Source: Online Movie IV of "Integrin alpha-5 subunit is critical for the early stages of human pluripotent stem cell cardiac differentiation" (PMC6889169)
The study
The authors differentiate human embryonic stem cells into cardiomyocytes, profile integrins (receptors for extracellular matrix) along the way, and use doxycycline (dox)-inducible CRISPRi (dCas9-KRAB plus a guide RNA) to repress the integrin alpha-5 subunit during the first three days of differentiation.

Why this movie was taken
It shows the dox-treated condition at day 15 of differentiation, with a 10X objective; companion movies show the same condition at 4X and the cultures without dox at 4X and 10X. The cells are HES3 NKX2-5eGFP/w, in which eGFP (green) reports expression of the cardiac gene NKX2-5. The culture appears to be the monolayer protocol, though the caption does not say so. There is a single panel: the first frame is a transmitted-light view and the last is green fluorescence. No clock or scale bar is visible in these frames, and the frame interval is not stated.

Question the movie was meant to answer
After early repression of integrin alpha-5, what do the day 15 cells look like, how are the NKX2-5-eGFP cells arranged, and is there any movement?

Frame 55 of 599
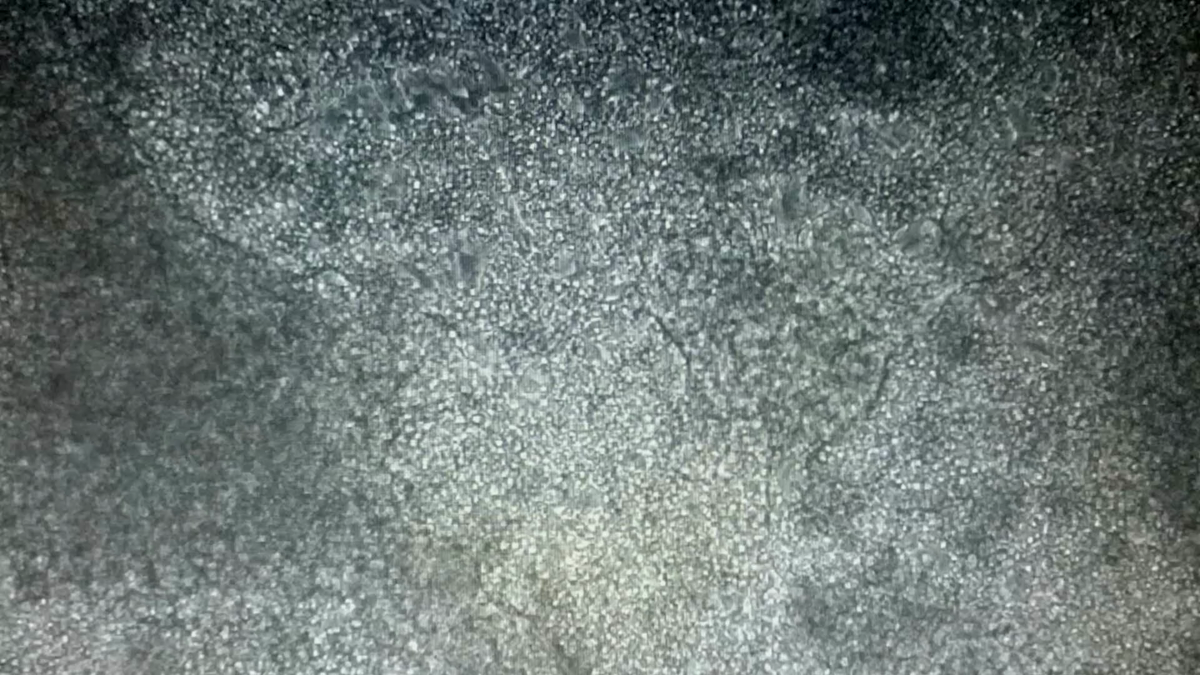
These are human embryonic stem cell derivatives at day 15, when a successful cardiac culture normally contains cardiomyocytes that beat spontaneously: calcium waves pass through gap junctions and trigger sarcomere shortening, so neighbouring cells pull together. To get there, pluripotent cells must first become mesoderm, then cardiac progenitors that switch on NKX2-5, the gene reported here by eGFP. Integrin alpha-5 pairs with beta-1 to bind fibronectin, and in mouse embryos this adhesion is needed for trunk mesoderm to extend and segment (PMC3142108). Dox-induced dCas9-KRAB repressed alpha-5 only during the first three days, so the culture now reveals the lasting consequence of losing that adhesion early, rather than an acute effect on mature heart cells.

The cells survive in large numbers, or at least still cover the dish: they form a crowded, nearly continuous layer of small, refractile, grainy bodies, some of which may be rounded or dying cells lying on top. A few dark creases and smoother patches interrupt the layer, probably folds or places where it thickens or thins. No obvious cardiac strands or ridges stand out, but transmitted light cannot identify NKX2-5-expressing cells, and one frame cannot show whether any of them contract.

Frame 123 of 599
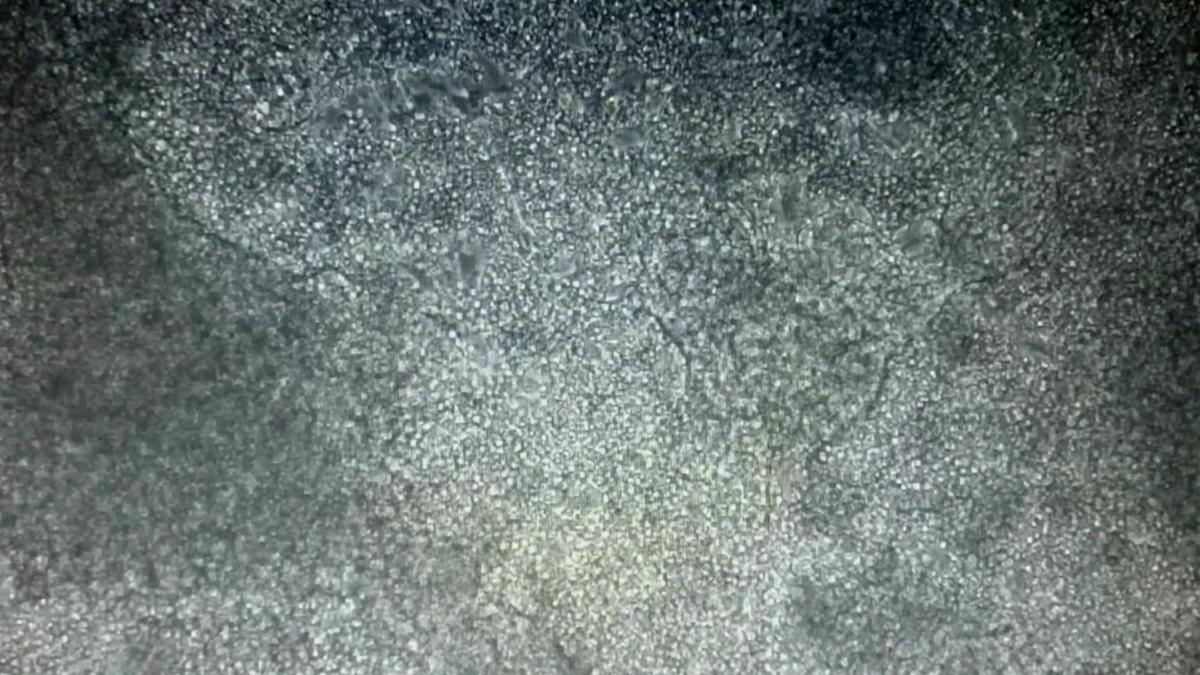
Part of the layer contracts once in this interval. From about frame 76, cells in one region pull together, reach their shortest state near frame 83 and let go again, with most of the recoil done by frame 95 and a slow tail beyond frame 110. The movement is tiny, about 1 to 3 pixels, so it is easy to miss at 10X, but it is organised: cells along one line beside the central crease move toward each other, shortening it by roughly 2%, and a second patch some distance away shortens in the same beat. The cells between and around them are carried along, while most of the layer stays almost still.

Fast shortening, slower relaxation and a local, converging pull are what coupled cardiomyocytes produce when sarcomeres shorten and then release; a camera shift would move the whole field one way. At an assumed 30 frames per second, shortening takes about a quarter of a second and the main relaxation about 0.4 seconds. So early alpha-5 repression has not prevented contractile cells from forming here. One beat cannot give a rhythm, and transmitted light does not show which cells express NKX2-5.

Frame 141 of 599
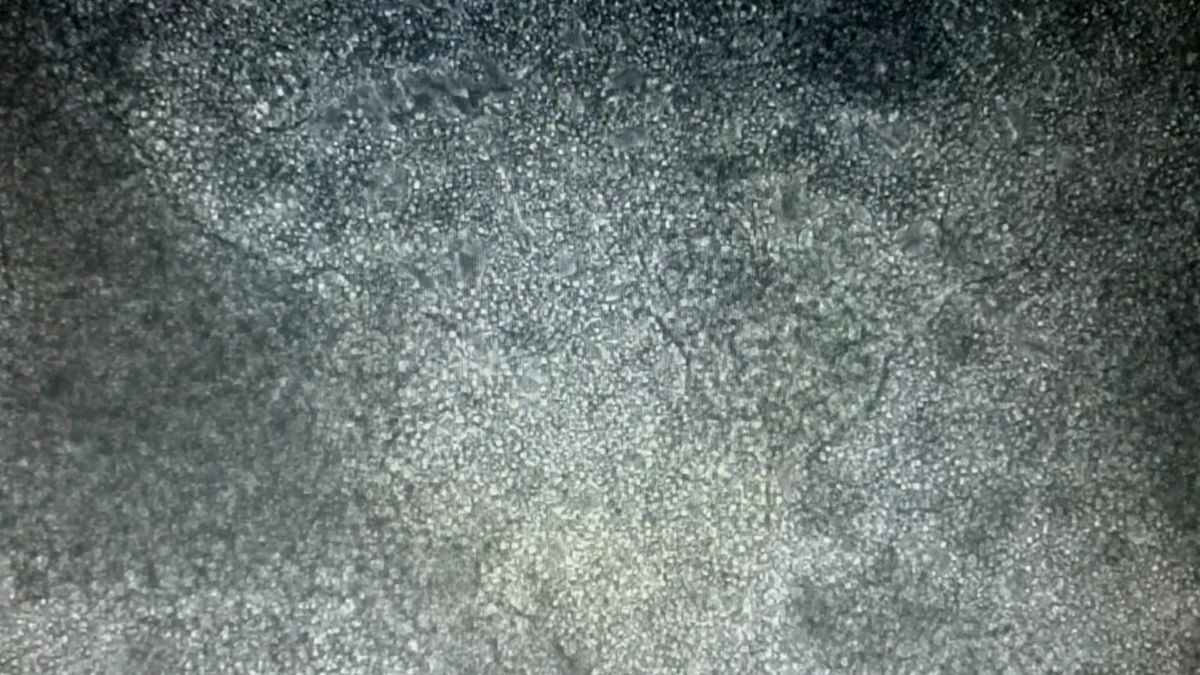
The contractile region rests. The recoil of the beat just seen has only a faint last trace left, and the crease, the smoother patches and the refractile bodies around them hold their positions and spacing. No group of cells shortens, and none is tugged by a neighbour.

This is what a beating sheet does between beats: calcium has been pumped back into its stores, the sarcomeres are lengthened, and the tissue waits for the next depolarisation. At the assumed 30 frames per second the stretch lasts under a second, and the rest since the last beat is already longer than the beat itself. The stillness therefore points to a slow rhythm rather than to an absence of contractile cells, though one beat is not enough to call it regular.

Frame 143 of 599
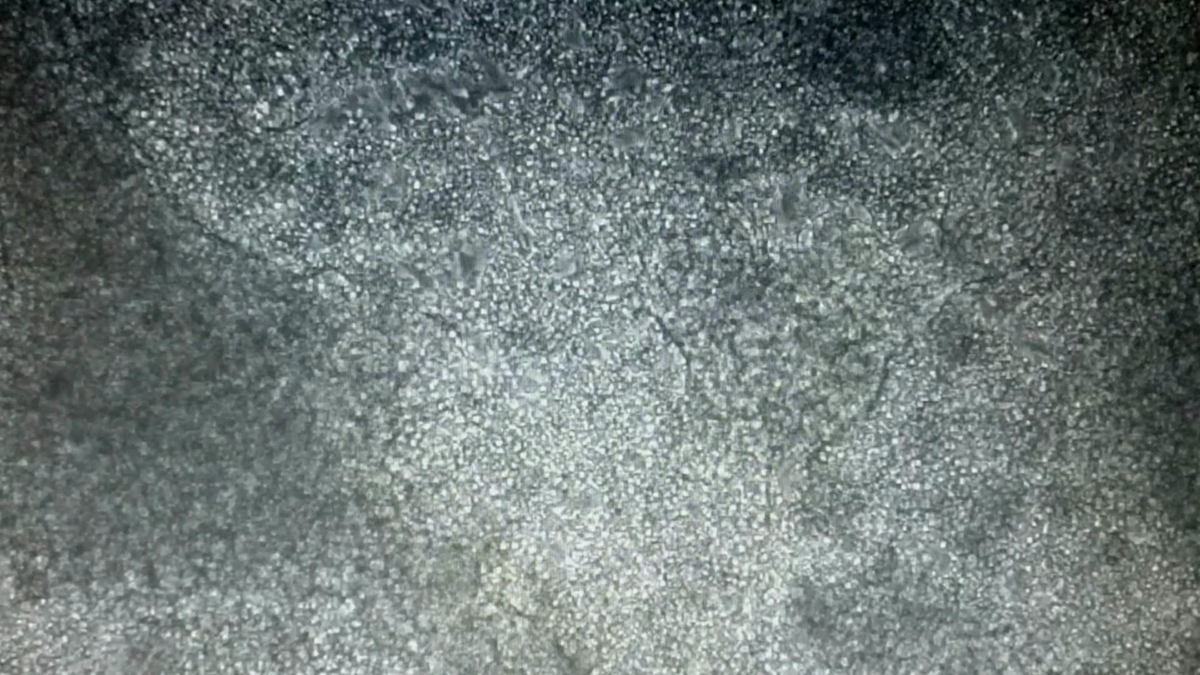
The cells stay at rest over these two frame steps: the crease, the thin strand near it and the surrounding refractile bodies keep the same spacing. The patchy shift in brightness and tint is not matched by any displacement, so it reads as camera or illumination change rather than a calcium-driven twitch or the onset of eGFP signal.

An interval this short is only a fraction of one contraction, so it says nothing new about rhythm. It shows only that the contractile region is still between beats here.

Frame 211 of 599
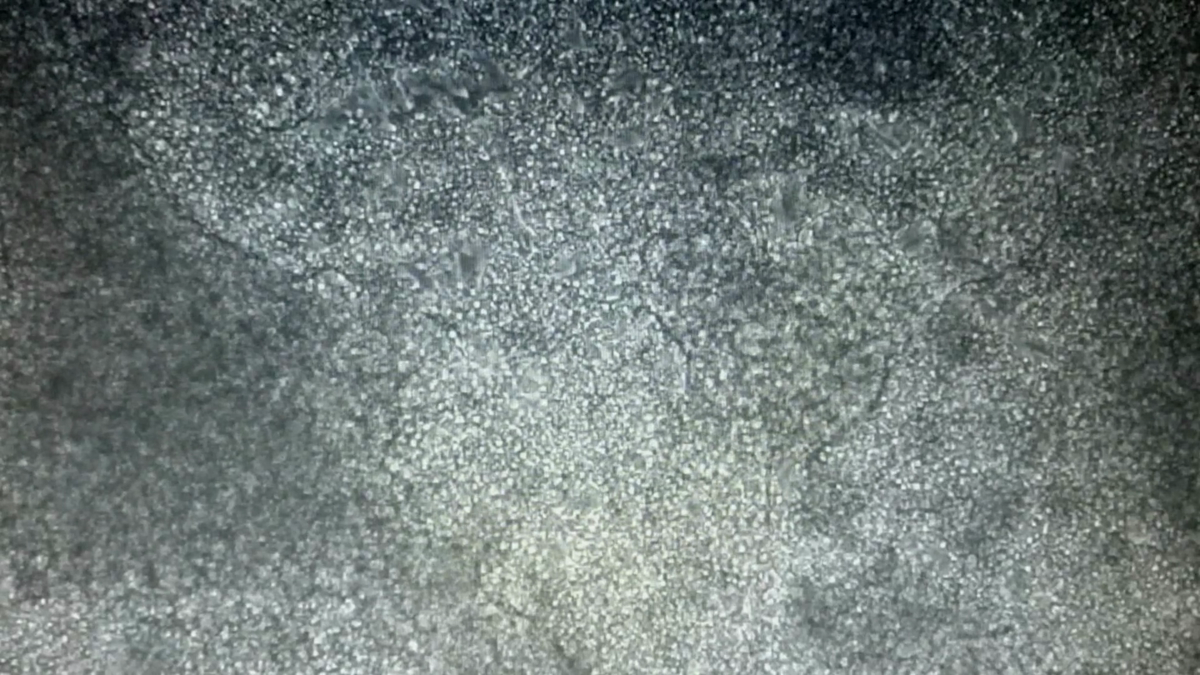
The tissue contracts a second time at the end of this interval. It rests until about frame 199, then the same cells pull together along the same lines as before, are shortest near frame 208, and are already letting go at frame 211. The central crease dims slightly as the cells beside it are drawn in, so its faint look at the end belongs to the beat: tissue tilting or flattening the fold as it shortens, while neighbours are dragged by up to about 3 pixels.

The two beats have almost identical patterns of displacement and size, which fits one electrically coupled group activated from the same source. Both patches reach peak shortening together. The interval from the first beat is about 123 frames, roughly four seconds at the assumed 30 frames per second, or about 15 beats a minute. That is slow for stem-cell-derived cardiomyocytes, so pacemaking may be sparse or immature here, but two beats do not yet show that it is regular.

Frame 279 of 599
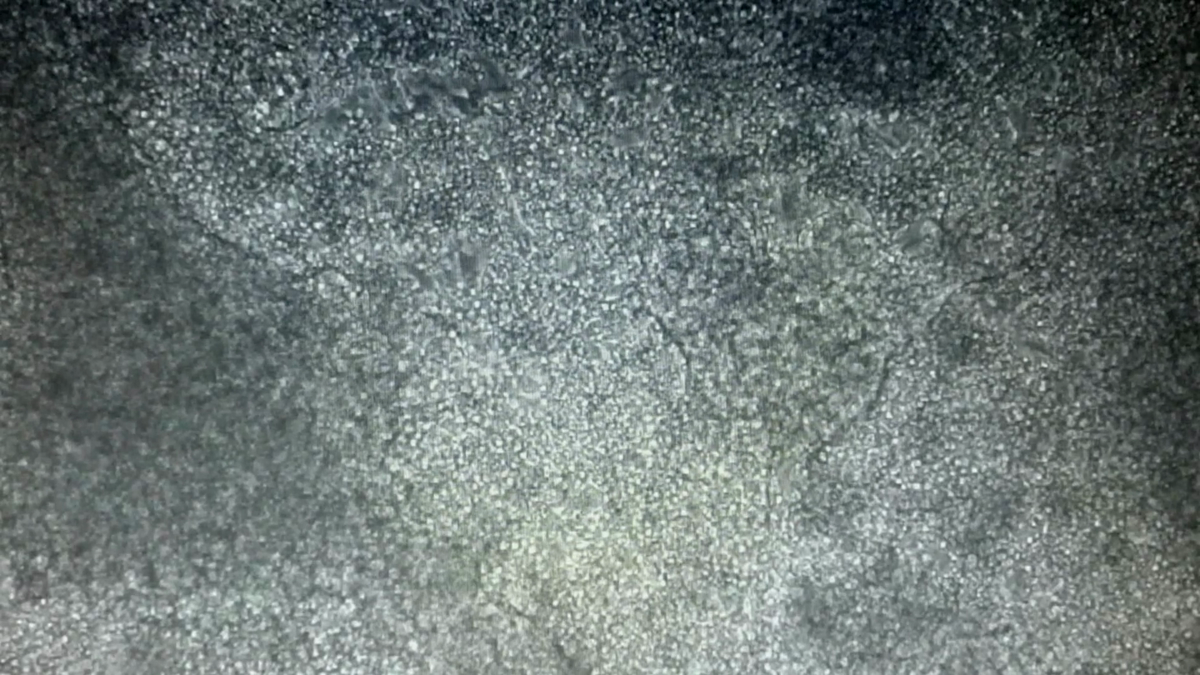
The contractile tissue finishes relaxing and then rests. Half of the shortening is released by about frame 215 and most by frame 225, followed by a slow return that takes until roughly frame 260. The central crease regains its contrast as the cells beside it return to their resting positions, so its fading was part of the contraction and not a change of focus.

Quick early release followed by a slow tail is typical of heart muscle: calcium removal ends force generation, then the stretched neighbours, matrix and substrate pull the tissue back the rest of the way. No new contraction starts by frame 279, already about 80 frames after the second beat began. At the assumed 30 frames per second the tissue spends only a small part of each cycle shortened, so a few frames chosen at random would usually find it still.

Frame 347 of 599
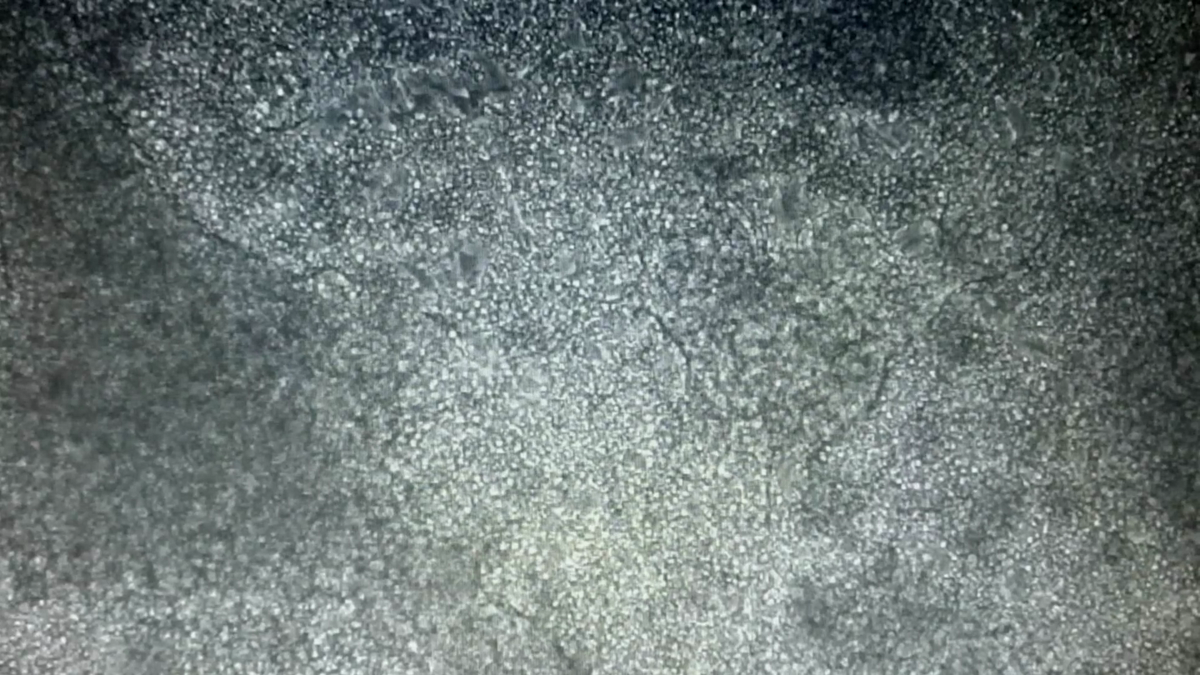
The tissue beats a third time, starting near frame 317, shortest near frame 325, and almost fully relaxed by frame 347. The same strand beside the central crease and the same outlying patch shorten, by the same small amounts, and the cells around them follow and return. The interval from the second beat is about 118 frames, close to the 123 before it, so the beating is regular: near one beat every four seconds at the assumed 30 frames per second.

Three matching beats make a coupled, spontaneously paced cardiac tissue the clear reading, limited to part of the field. The refractile bodies ride with the contracting cells and come back to their places, so most are probably attached to the sheet rather than floating. The cells therefore adhere well enough at day 15 to transmit force, perhaps through recovered alpha-5 or other integrins. Transmitted light alone cannot show whether the beating cells are the ones that express NKX2-5.

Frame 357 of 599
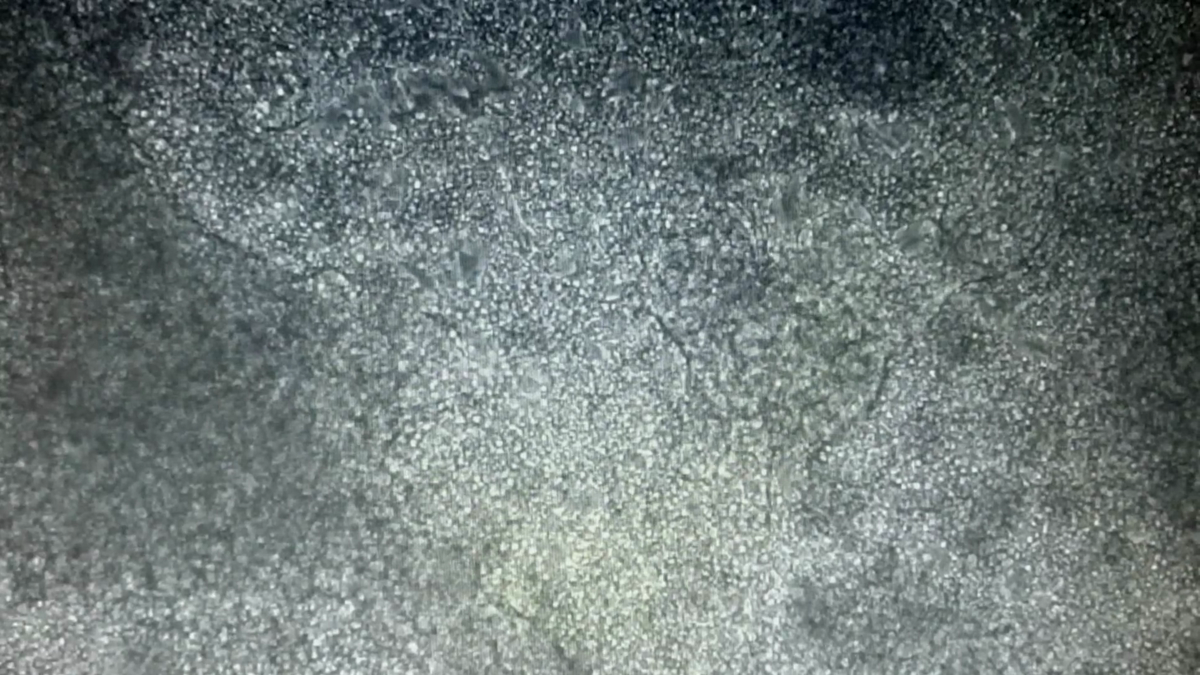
The contractile tissue is in the last, slow part of relaxation and then at rest: the central crease, the pale strand beside it and the surrounding refractile bodies keep their spacing, and no new beat starts. The small creep of the outer parts of the layer does not have the beat's converging pattern, so it is a change in the recorded view.

At the assumed 30 frames per second this is only about a third of a second, a small part of the roughly four-second cycle. A quiet interval here is what the established rhythm predicts, since the last contraction was shortest only about 30 frames before.

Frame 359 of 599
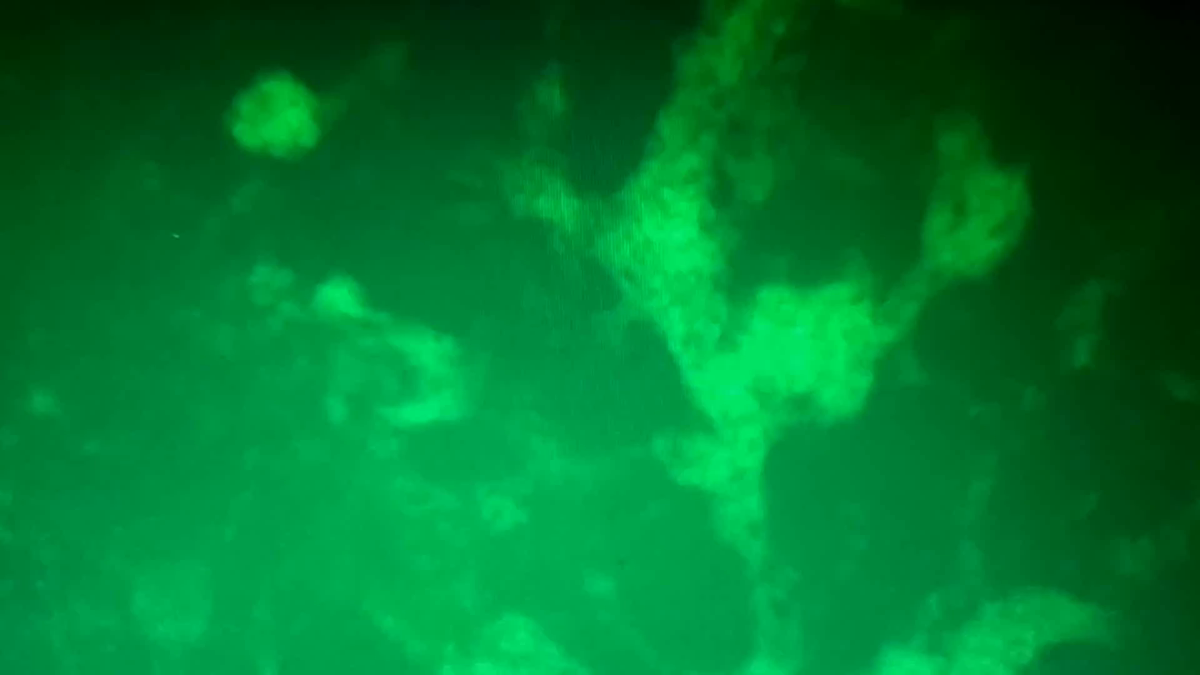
The beating tissue turns out to be cardiac by its gene expression: eGFP now reports NKX2-5 in a branching strand that widens into a dense cluster, sends an arm to a second clump, and is joined by separate islands and fainter patches. The sudden appearance is the change from transmitted light to fluorescence, not gene activation. The places that shortened in the transmitted-light beats lie mainly on this strand, cluster and linked clump, which moved about four times as much as the dim areas, while the far islands barely moved. The reporter-positive cells leave wide dim gaps, although the diffuse haze may hide weak expression.

The two creases followed earlier line up with edges of the strand and the central cluster, so they probably mark borders between thicker NKX2-5-positive tissue and its neighbours. Early alpha-5 repression did not abolish cardiac commitment or contraction. Incomplete repression, escaping cells or other integrins could explain this: in another human stem cell study, blocking alpha-5 with an antibody did not reduce cardiomyocyte formation, whereas blocking alpha-4 or alpha-V did (PMC9236614).

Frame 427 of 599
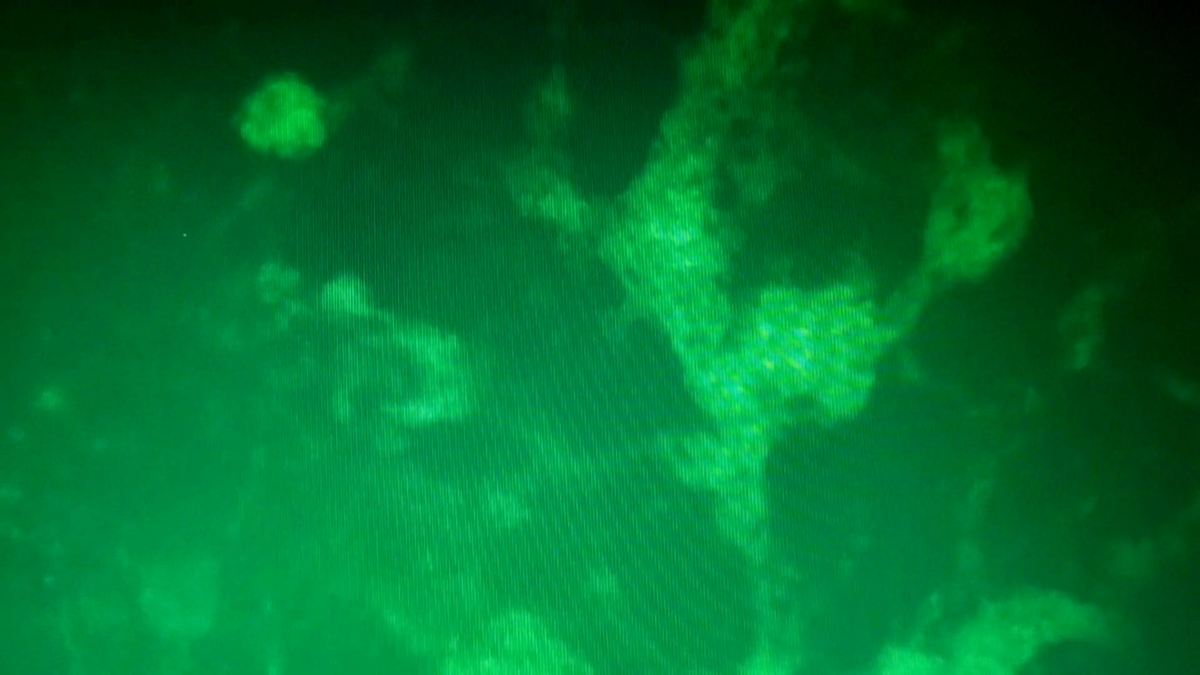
The NKX2-5-expressing tissue beats once early in this fluorescence view. It begins to shorten near frame 364, is shortest near frame 370 and has mostly relaxed by frame 382, then rests to frame 427. Once the drift of the whole view is set aside, the strand, cluster and linked clump move in the same converging pattern, and by about the same amount, as in transmitted light. So the cells that carry the reporter are the ones that contract, and commitment and working sarcomeres go together here.

The islands on the far side shift toward the cluster over the same frames and stay there. A tiny speck, bright in every channel and so not eGFP, shifts with them, and nothing springs back, so this slide is the recorded view changing on top of the beat. The dimmer, striped signal is interference in the recording; eGFP lasts for hours or longer and would not follow NKX2-5 activity, or calcium, at this speed.

